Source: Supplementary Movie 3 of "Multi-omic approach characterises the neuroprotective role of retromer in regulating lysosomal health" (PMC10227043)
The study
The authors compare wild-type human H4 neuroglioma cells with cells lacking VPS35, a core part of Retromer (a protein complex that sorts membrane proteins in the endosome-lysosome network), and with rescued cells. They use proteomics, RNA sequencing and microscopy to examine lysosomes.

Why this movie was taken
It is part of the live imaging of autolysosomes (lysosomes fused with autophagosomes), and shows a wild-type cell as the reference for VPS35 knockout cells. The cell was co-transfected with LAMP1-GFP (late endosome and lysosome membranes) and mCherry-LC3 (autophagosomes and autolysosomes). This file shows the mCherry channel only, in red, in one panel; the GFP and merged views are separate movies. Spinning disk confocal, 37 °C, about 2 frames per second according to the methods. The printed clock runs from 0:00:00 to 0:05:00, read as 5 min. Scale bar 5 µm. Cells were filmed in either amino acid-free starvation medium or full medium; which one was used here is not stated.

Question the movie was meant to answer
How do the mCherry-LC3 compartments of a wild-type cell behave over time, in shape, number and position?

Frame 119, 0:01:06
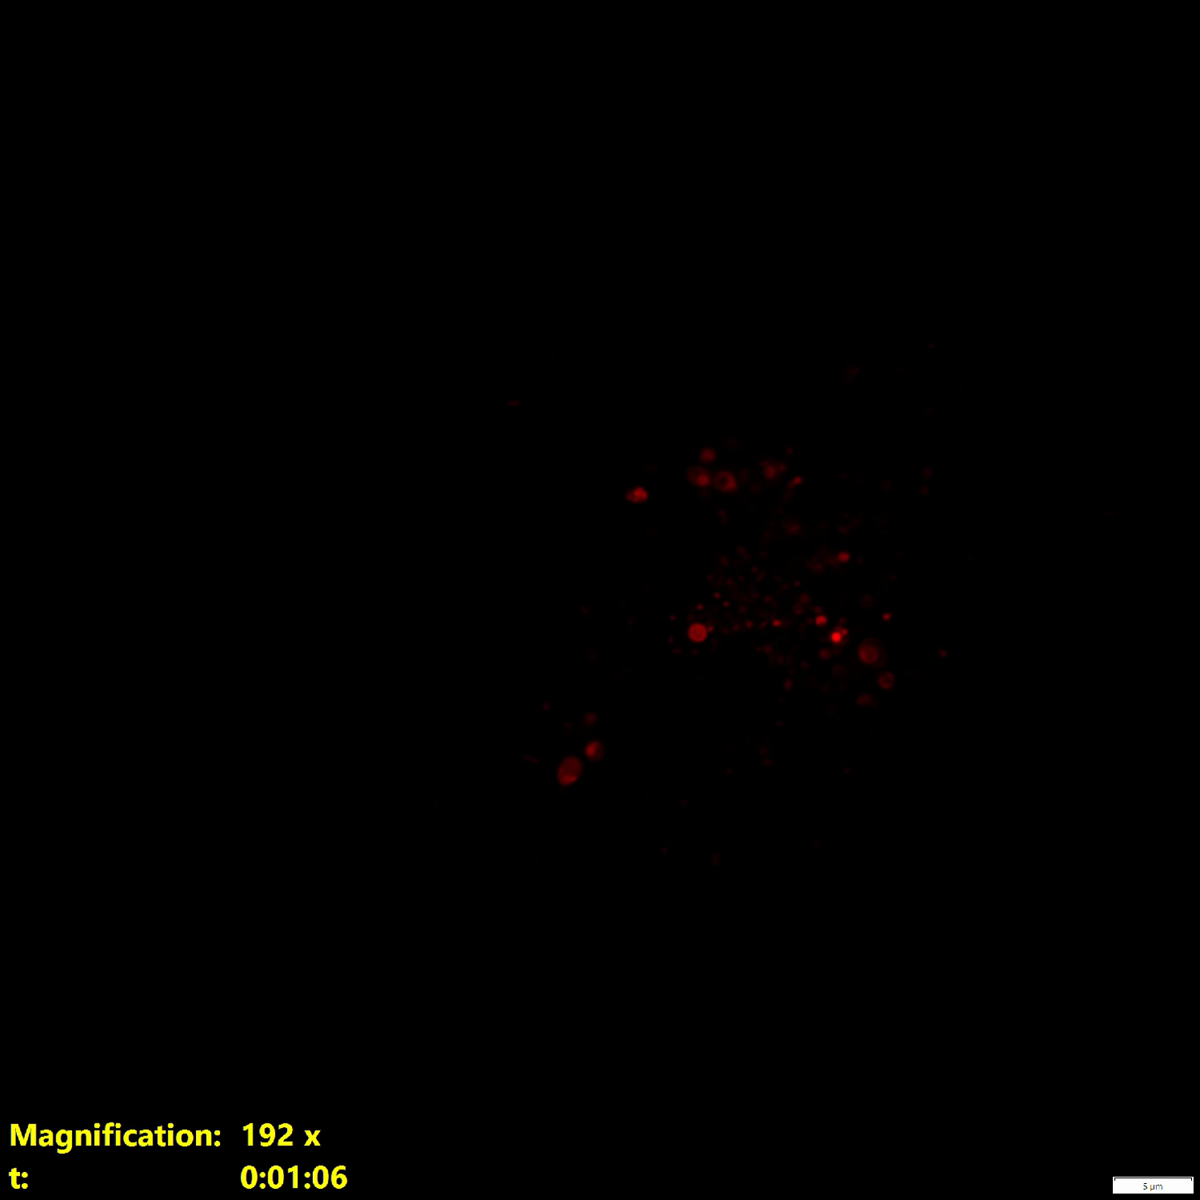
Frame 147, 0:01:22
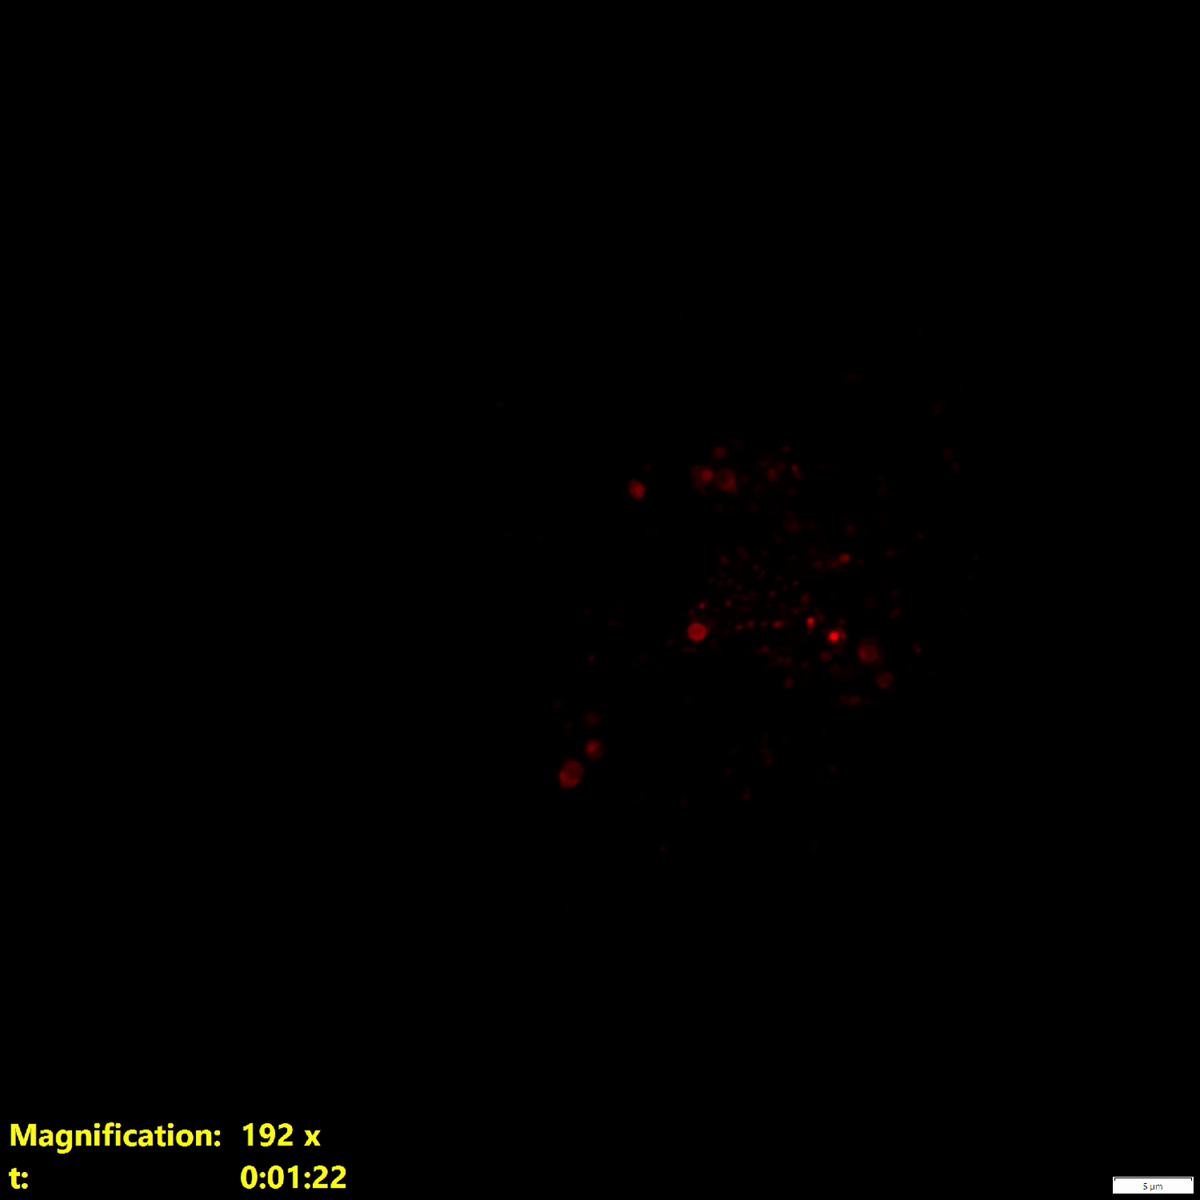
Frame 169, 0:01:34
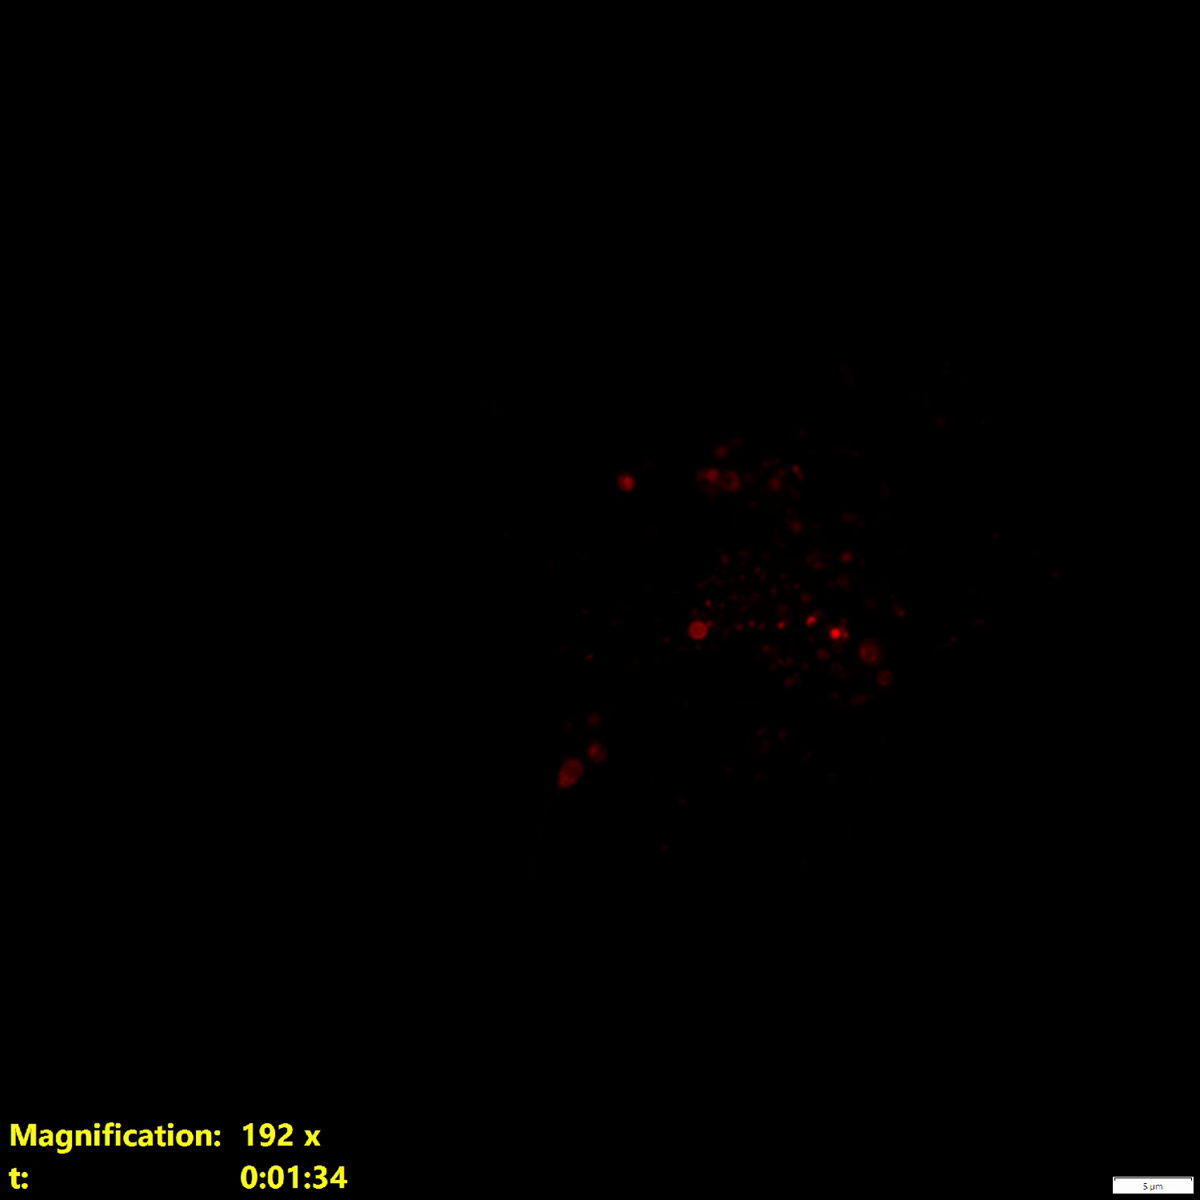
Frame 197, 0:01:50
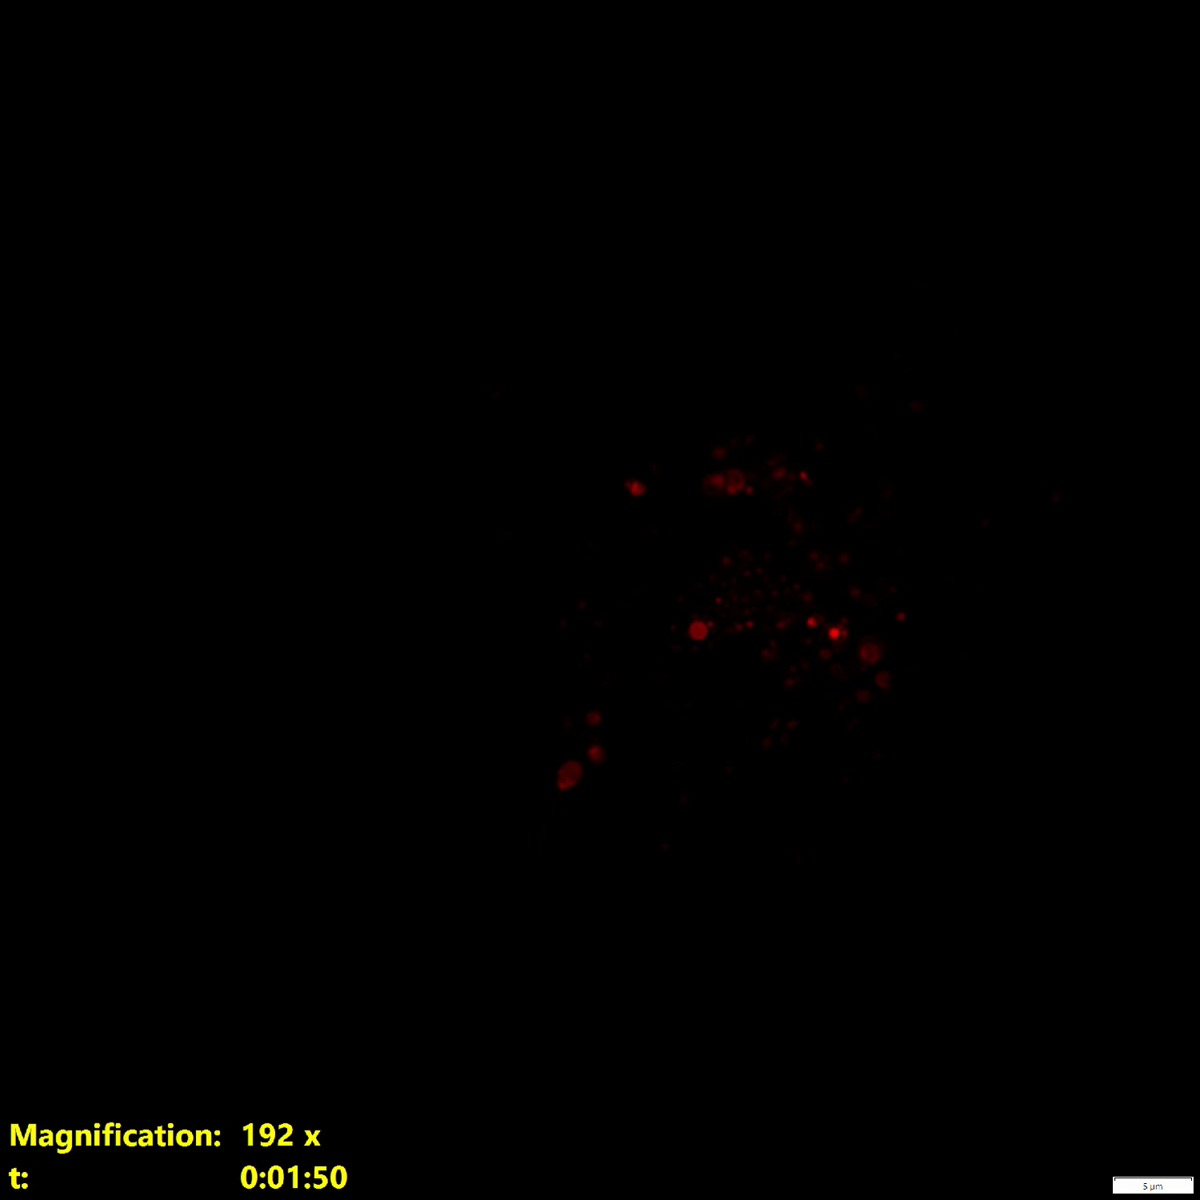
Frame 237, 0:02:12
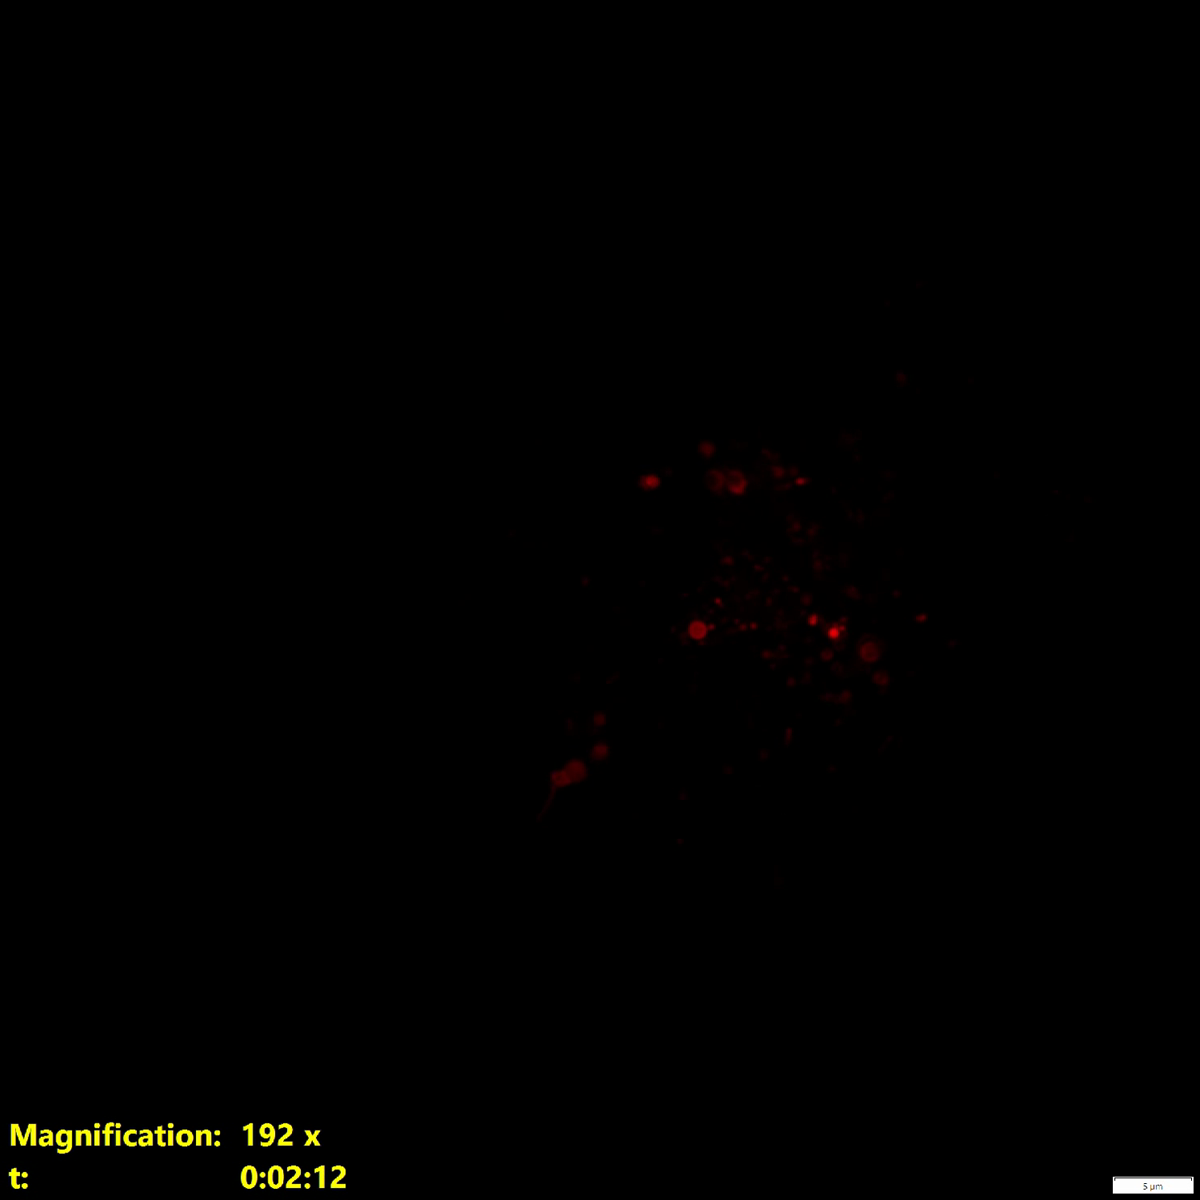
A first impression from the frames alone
Body shape varies inversely with tubule length, as if one membrane supply moves between them. Seen: the body is roundest when its tubule is longest (about 1:22; 11 µm or more in the companion LAMP1 view). When the tubule runs back (2:06-2:18) the body becomes bilobed and irregular, then compacts by 2:33. Established: pulling a tubule from a closed vesicle takes up spare surface area and raises tension, and release returns that area. Inference: the autolysosome carries spare membrane that the tubule stores and gives back, so a round body means the pull is on and a lumpy body means it has just been released. This reverses the intuitive reading of shape in still images, where a round compartment would be scored as inactive. A docked second compartment could also look bilobed, but the two lobes later merge into one outline.

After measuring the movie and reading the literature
Organelle rounds up while its tube is out
In one organelle of one living human cell, the body was smooth while its long membrane tube was out and turned lumpy within seconds of the largest snap-back, with signs that some membrane passed from tube to body.

What could not be tested comes first: this is one organelle in one cell, nothing was perturbed, and membrane tension was not measured. The other wild-type movies show the same cell, and the knockout movies gave no tubule to compare in the frames viewed.

The autolysosome outside the cluster holds a long thin tube for two minutes, loses it at about 2:06 and then grows new ones. The first reader saw its body look smooth with the tube out and lumpy when it ran back. That is in the pixels. LAMP1 tubule length and mCherry body circularity rise and fall together (rho 0.89; 0.54 after removing slow trends; zero lag), while two neighbours show no such fast link. Of 12 length changes of 1 µm or more that I list, 9 go with shape in the same direction and 3 are flat, including a recoil of 2.4 µm at frame 205. The body is as circular at 4.5 µm as at 12 µm, and less elongated, so the link is not proportional and the body is not roundest at the longest tube.

Does membrane move between the two? In the main retraction, probably: body LAMP1 rises by 14.7k as the tubule's 9.8k vanishes. The sum rises 10%, more than its noise, and in the small recoil and the late shortening the budget closes poorly. The inferred tube radius of about 54 nm is plausible, and the shrinking tube brightens per unit length, as if it fattens. These are display-scaled, clipped movies, and the volume estimate also rises 20%.

Two parts of the first account need changing. The second lobe is not only returned membrane: a LAMP1-dense cap present from frame 1 keeps its content and swings from 0.75 to 1.8 µm off centre. Masking it leaves a threefold rise in lobe area in the main retraction, but little in the 157 recoil, where the displaced cap explains most of the change. Whether it is a closed compartment is unknown. And the body becomes smooth again as new tubules are pulled, not at rest; direct deformation by motors is not excluded.

The paper shows this organelle for 5 s while tubulating (Fig. 7d) and says tubulation maintains volume; I found no retraction or shape measure there. The nearest paper opened, PMC4823757, pulls tubes from autolysosomes without following body shape in the passages read. The physics is textbook; what is left is one measured case in a living cell. Next: release tubules by nocodazole or laser in several cells, with a tension probe.

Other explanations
1. A separate docked compartment swings out and makes the outline bilobed (about 0.4 as a contributor, 0.2 as the main cause). For: a LAMP1-bright cap is present from frame 1, with nearly constant content (10.5k before, 11.2k at the lumpiest time), is poorer in mCherry than the chamber when lumpy (35 against 51), and moves from 0.75 to 1.8 µm from the chamber centre at retraction. So the cap itself is not returned membrane. Against: with the cap masked, extra lobe area still rises from 0.36 to 1.17 µm2 and LAMP1 outside the cap from 24k to 37k; the ring appears to open into the lobe at frames 233-249 and the outline rejoins. In the 155-160 recoil, though, cap-free lobe area rises little (0.32 to 0.41 of a total 0.38 to 0.83), so there the cap accounts for most of the shape change. Closed or open is not resolved.
2. The retracting stump is counted as body (about 0.1). Against: holds with larger openings; the lobe persists with a measured tubule of 0.4 µm. Thick short tubules after frame 358 may still add to the late irregular values.
3. Slow drift or bleaching alone (0.03 for the fast events). Trend-removed r 0.54; controls flat.
4. Motors deform the body directly (about 0.3, not exclusive): the late elongated body has short, thick tubules pulling on it. Not tested.

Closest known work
Nearest opened: PMC4823757 (passages): kinesin pulls tubules from autolysosomes and liposomes; larger vesicles tubulate more; excess area and tethering force discussed. Same: motor-pulled autolysosome tubules and area as a limit. Left as new: following one autolysosome's body shape and LAMP1 content through extension and retraction.
PMC11188082 (opened, passages): damaged-lysosome tubules extend by JIP4 and retract by RILPL1/dynactin. Same: reversible tubules. Differs: no body shape or membrane budget in the passages found.
PMC9203271 (opened, passages): osmotic shrinkage of macropinosomes precedes tubular budding. Differs: volume change, not tubule retraction.
PMC10227043 (source, opened): see above.
PMC6697732, PMC12459091, PMC4394477 (search results, not opened): tubule initiation, tubule motors, organelle shape theory.
Tethers using up spare area of giant vesicles is established knowledge.

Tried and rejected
First crop missed the organelle. Shape at frames 1-57 from simple thresholding was wrong because a neighbour touched it; replaced by a watershed split. Ring-only roundness in LAMP1 was not fitted because the cap dominates. Solid-of-revolution area and volume are blur-limited, order of magnitude only. mCherry per tubule length is not used as volume because dim values are clipped. KO movies gave no tubule to measure in the frames viewed. Tests that could not be run: tension probe, nocodazole or laser cut, more cells, super-resolution or electron microscopy of the cap.

